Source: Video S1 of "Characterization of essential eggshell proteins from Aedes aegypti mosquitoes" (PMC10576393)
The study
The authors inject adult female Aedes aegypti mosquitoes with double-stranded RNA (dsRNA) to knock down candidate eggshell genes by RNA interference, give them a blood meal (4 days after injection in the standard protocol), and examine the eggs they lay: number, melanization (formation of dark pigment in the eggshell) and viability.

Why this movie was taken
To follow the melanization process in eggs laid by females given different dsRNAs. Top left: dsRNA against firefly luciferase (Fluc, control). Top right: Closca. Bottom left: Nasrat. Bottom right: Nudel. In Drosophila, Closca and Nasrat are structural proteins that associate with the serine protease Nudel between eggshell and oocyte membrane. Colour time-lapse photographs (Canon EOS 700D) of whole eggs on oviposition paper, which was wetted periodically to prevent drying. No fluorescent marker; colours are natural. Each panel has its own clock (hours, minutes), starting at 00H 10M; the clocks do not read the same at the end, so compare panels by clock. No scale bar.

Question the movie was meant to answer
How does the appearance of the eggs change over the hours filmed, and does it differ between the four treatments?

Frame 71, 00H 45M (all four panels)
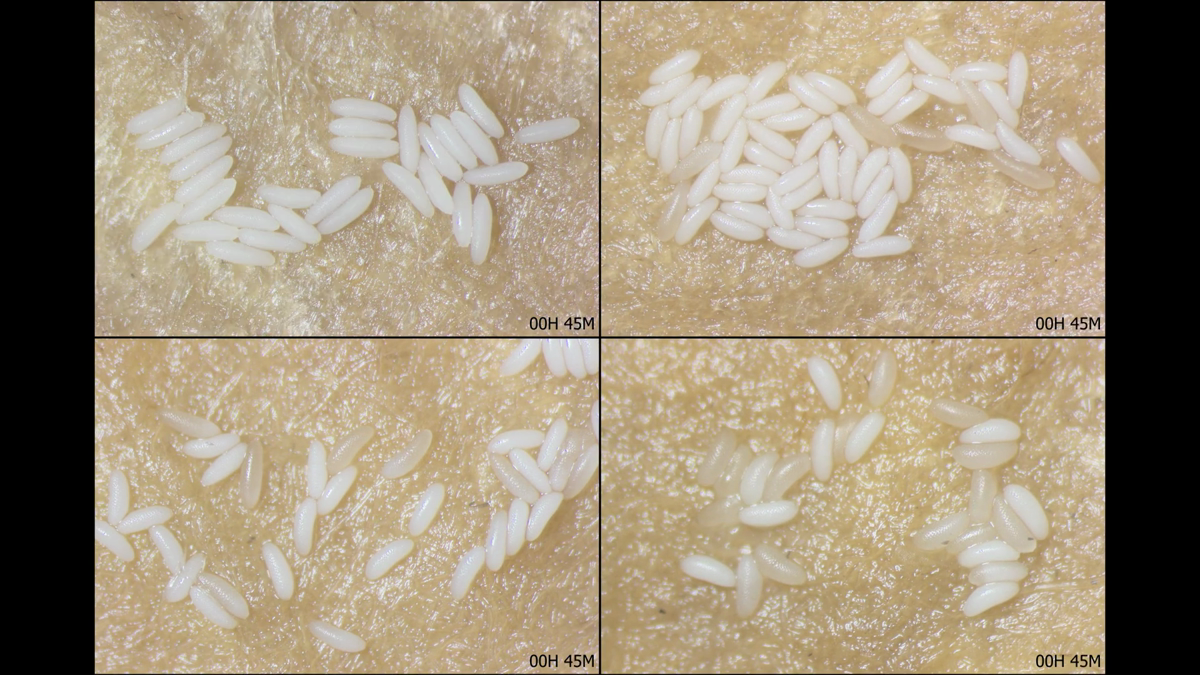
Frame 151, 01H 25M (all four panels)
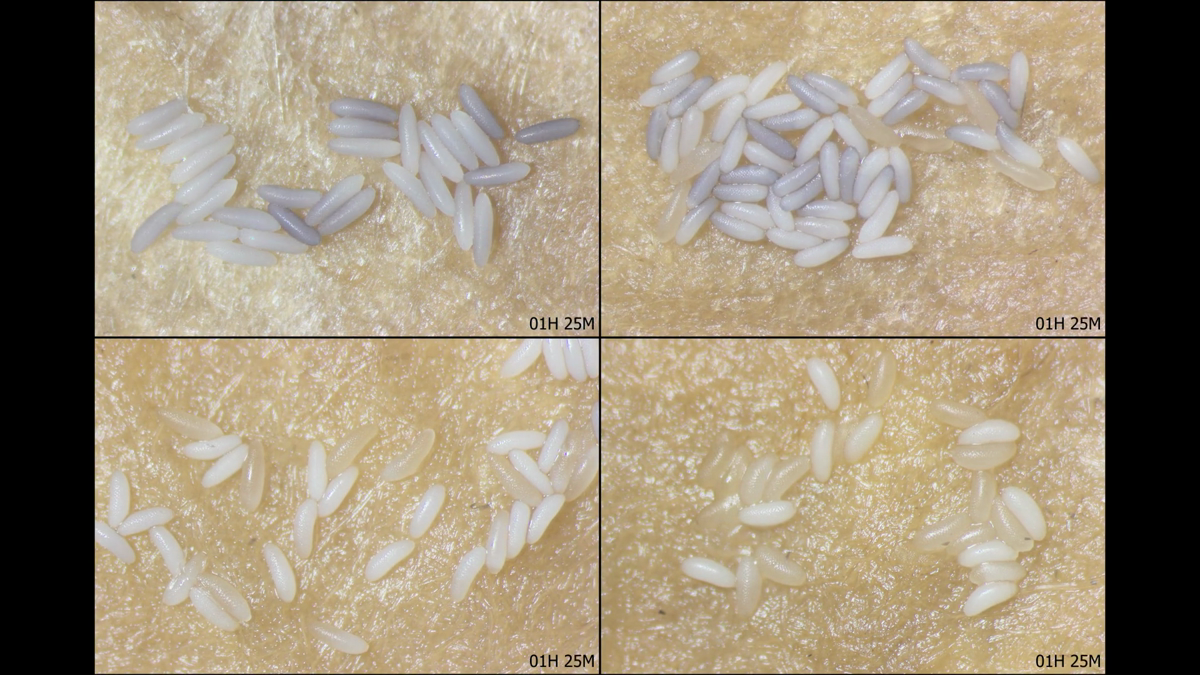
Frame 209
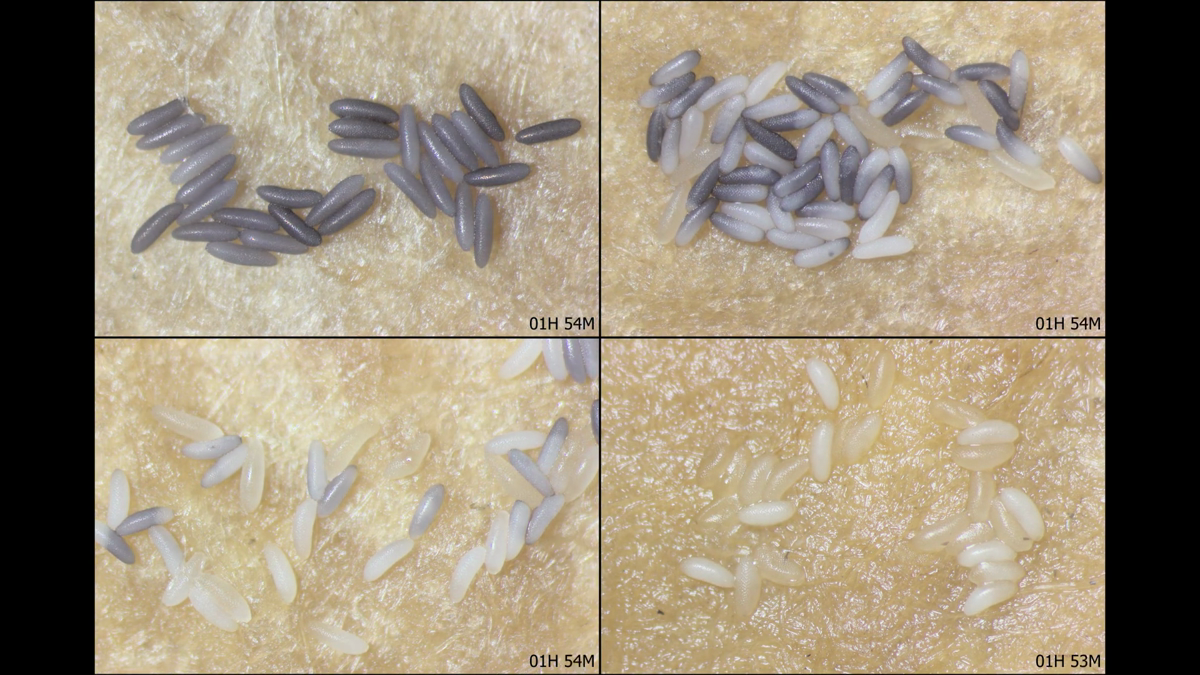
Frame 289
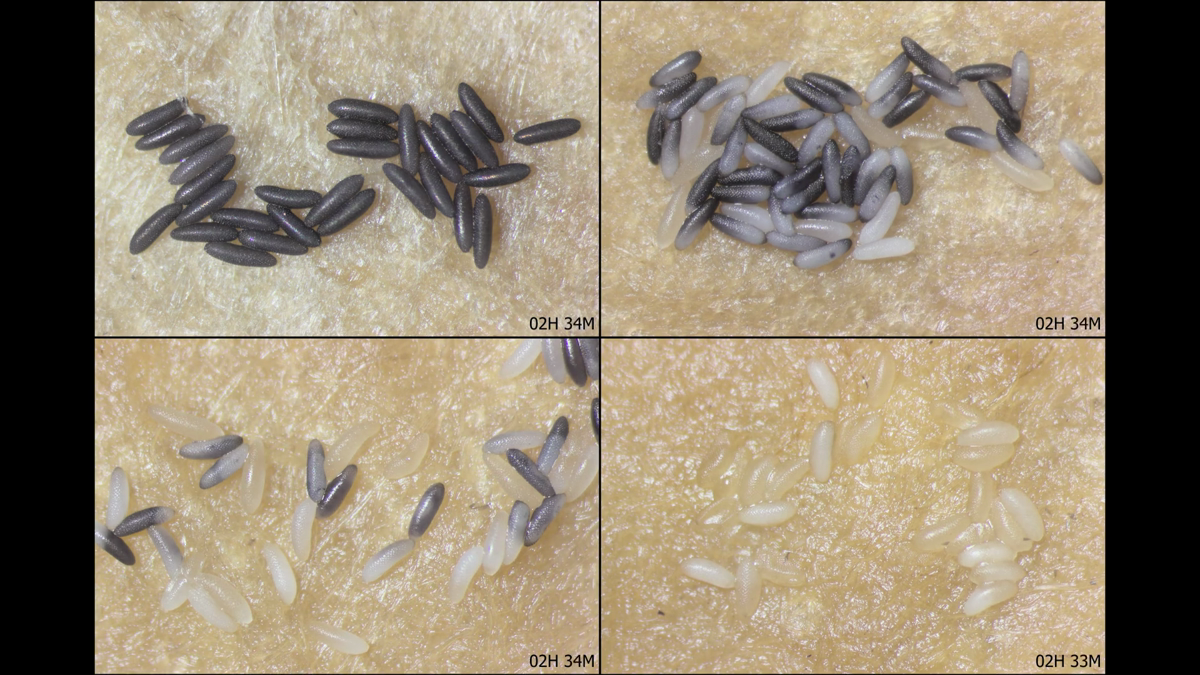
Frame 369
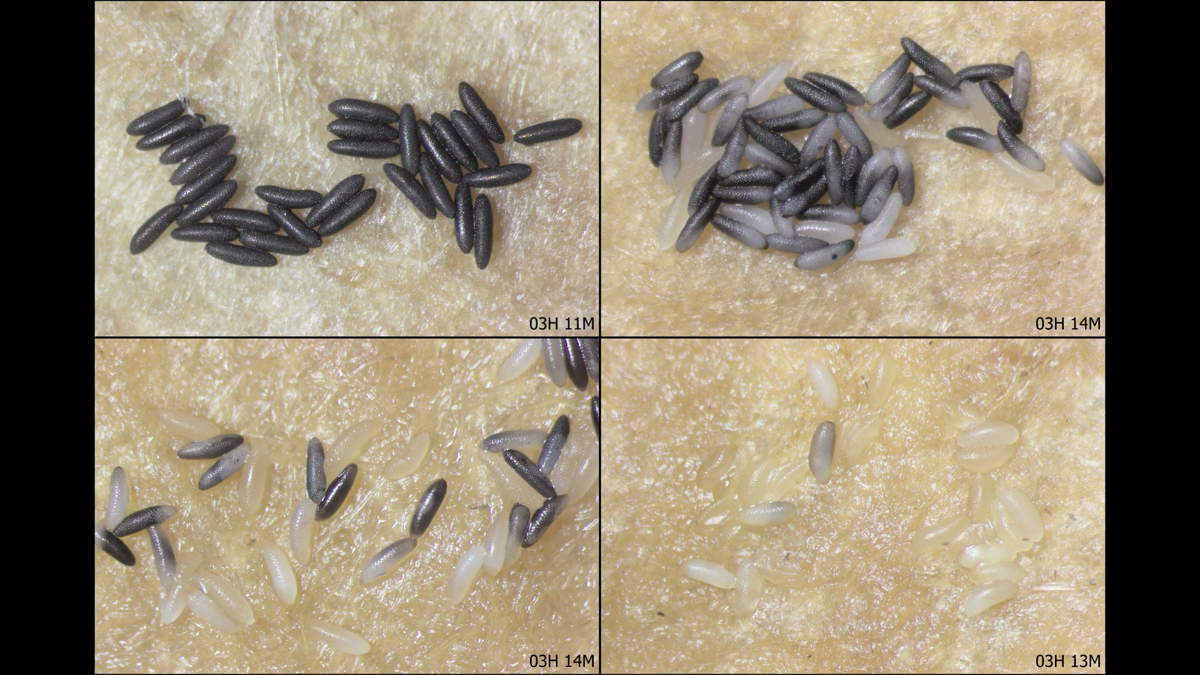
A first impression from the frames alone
Knockdown eggs melanize from one end, and some of the dark/pale borders persist. Frames show many Closca and Nasrat eggs with one grey end and one white end. Many pale ends fill in later, but some do not, and the second Nudel egg keeps its border for over an hour. The background predicts more or less pigment, not an axial pattern. Inference: activation or retention of melanization enzymes may be regionally organised along the shell, and these proteins may be needed to make it uniform. Whether the leading end is anterior or posterior cannot be read here.

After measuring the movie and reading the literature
Knockdown mosquito eggs often darken from one end
In this movie many eggs from a mosquito lacking the eggshell protein Closca, and a few from Nasrat and Nudel knockdowns, darken from one end and can stay half dark for hours, while control eggs darken more evenly; which end leads, and why, cannot be read here.

After laying, a mosquito egg turns from white to black as its inner shell layer melanizes. In the control panel each egg darkens nearly evenly. Many Closca eggs instead become grey at one end while the other stays white; some Nasrat eggs and one Nudel egg do the same.

What could not be tested comes first. The micropyle is not resolved, so neither pole can be named; no enzyme was mapped; and there is no second movie. The reader's condition for refutation, that the leading end follows contact, is not excluded: the darker end is the more crowded one in 16 of 22 Closca, 11 of 14 control and 4 of 5 Nasrat eggs with unequal contact. The Nudel egg and one pair of neighbours go against it.

What is seen: I followed darkening along each egg, relative to that egg before pigment. At equal pigment the end thirds differ by a median of 0.17 in Closca and 0.06 in controls; 18 of 43 Closca and 0 of 29 control eggs differ by more than 0.2. Nasrat has 3 of 12 and as a group is not reliably different from control. Among 29 two-toned Closca eggs the dark end is the same in 29 at 02H34M and 25 at 04H18M, when 18 are still two-toned. One of six Nudel eggs keeps a border for about two hours.

Against a simple contrast, control asymmetry also rises with time (14 of 29 above 0.1 by frame 369) while Closca falls, so late medians are close. A few eggs are spotted or dark at both ends. Eggs in a pile are not independent.

I favour low, uneven remaining activity that exaggerates a small difference along the normal shell. This is inference. Contact, or a leaky shell (dye uptake rises in these knockdowns, and some Nudel follicles look stained at one end), could do the same.

The paper's text and Table S3 describe these eggs only as incompletely melanized. Its Figs 2A, 4B and 5B nevertheless show half-dark eggs plainly, above all after Nudel knockdown, so the end state is printed. Fig. 1 was not opened. New is the development from one end, its stability and its measured excess in Closca. The EOF1 paper reports partially melanized eggs without, in passages read, an axial pattern. My searches found no paper on the direction of melanization along a mosquito egg, but they match only titles and abstracts of open papers.

The pattern is real and simple, of moderate interest, and could be settled by scoring the micropyle in single, immersed eggs.

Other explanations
1. Surroundings (neighbours, water film, air) set the leading end (about 30%). For: the darker end is the more crowded one in Closca 16/22 (P = 0.05; rho 0.51, P = 0.005, n = 29), Fluc 11/14 (P = 0.06; rho 0.56, P = 0.02) and Nasrat 4/5 (P = 0.4). Against: Nudel egg 1 is dark at the end on open paper; adjacent Closca eggs 37 and 38 lead from opposite ends; Closca has no common image direction (R = 0.14, P ~ 0.6). The score is crude, and the same trend in controls may partly be overlap or shadow.
2. Leaky shell: uneven water entry or loss of pigment precursors (about 15%). For: raised rhodamine uptake after knockdown; some Nudel follicles in Fig. 6E look stained more at one end; many Nudel eggs clear and flatten. Against: Closca and Nasrat follicles in Fig. 6E look evenly stained, though Closca has the most two-toned eggs here.
3. Fixed anterior-posterior order, for example an egg-activation wave or posterior-first shedding of follicle cells (about 7%). For: Fig. 12C shedding; pole-initiated calcium wave in Drosophila. Against: no micropyle visible, so untested.
4. Imaging artefact (about 3%). Against: each egg is normalised to itself, null 0.006-0.012, stable sign, published stills. It may still add to the late control asymmetry.

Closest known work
Nearest: PMC10576393 (source, opened): same eggs; half-dark eggs are visible in Figs 2A, 4B and 5B. Left as new: time course from one end, stability of the border, and a measured excess over control. PMC6324781 (EOF1 knockdown, opened by search words): non-melanized, partially melanized and melanized eggs, and follicles partly melanized within the ovary; different gene, no end-to-end pattern in passages read. PMC8716798 (Yellow-y, Aedes albopictus, opened by search words): yellow-g/g2 knockdown delays melanization and changes shell shape; no axial pattern in passages returned. PMC4234484 (eggshell proteome, opened by search words): transcripts in follicle cells; no polar pattern in passages read. PMC8331238 (Drosophila egg activation, opened by search words): swelling-driven calcium wave from the posterior pole; analogy only. PMC5679640 (search result only): endochorion darkens within two hours of laying.

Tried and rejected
Automatic axis refit swapped neighbouring eggs, so the hand-drawn axes were kept; some are a few pixels off. Reading anterior from egg outline: ends look alike at this resolution and the micropyle is not resolved (compare SEM). Common image direction: none in Closca (R = 0.14), some in Fluc (R = 0.45, P = 0.04), where rows lie parallel. Relative to pile centre: Closca 18 toward, 11 away; Fluc 8 and 8; Nasrat 2 and 3; not informative. Near-parallel neighbours: 5 pairs same, 1 opposite in both Closca and Fluc; cannot separate laying order from surroundings. Both ends dark as the general rule: 0/48 Closca, 1/18 Nasrat by threshold.

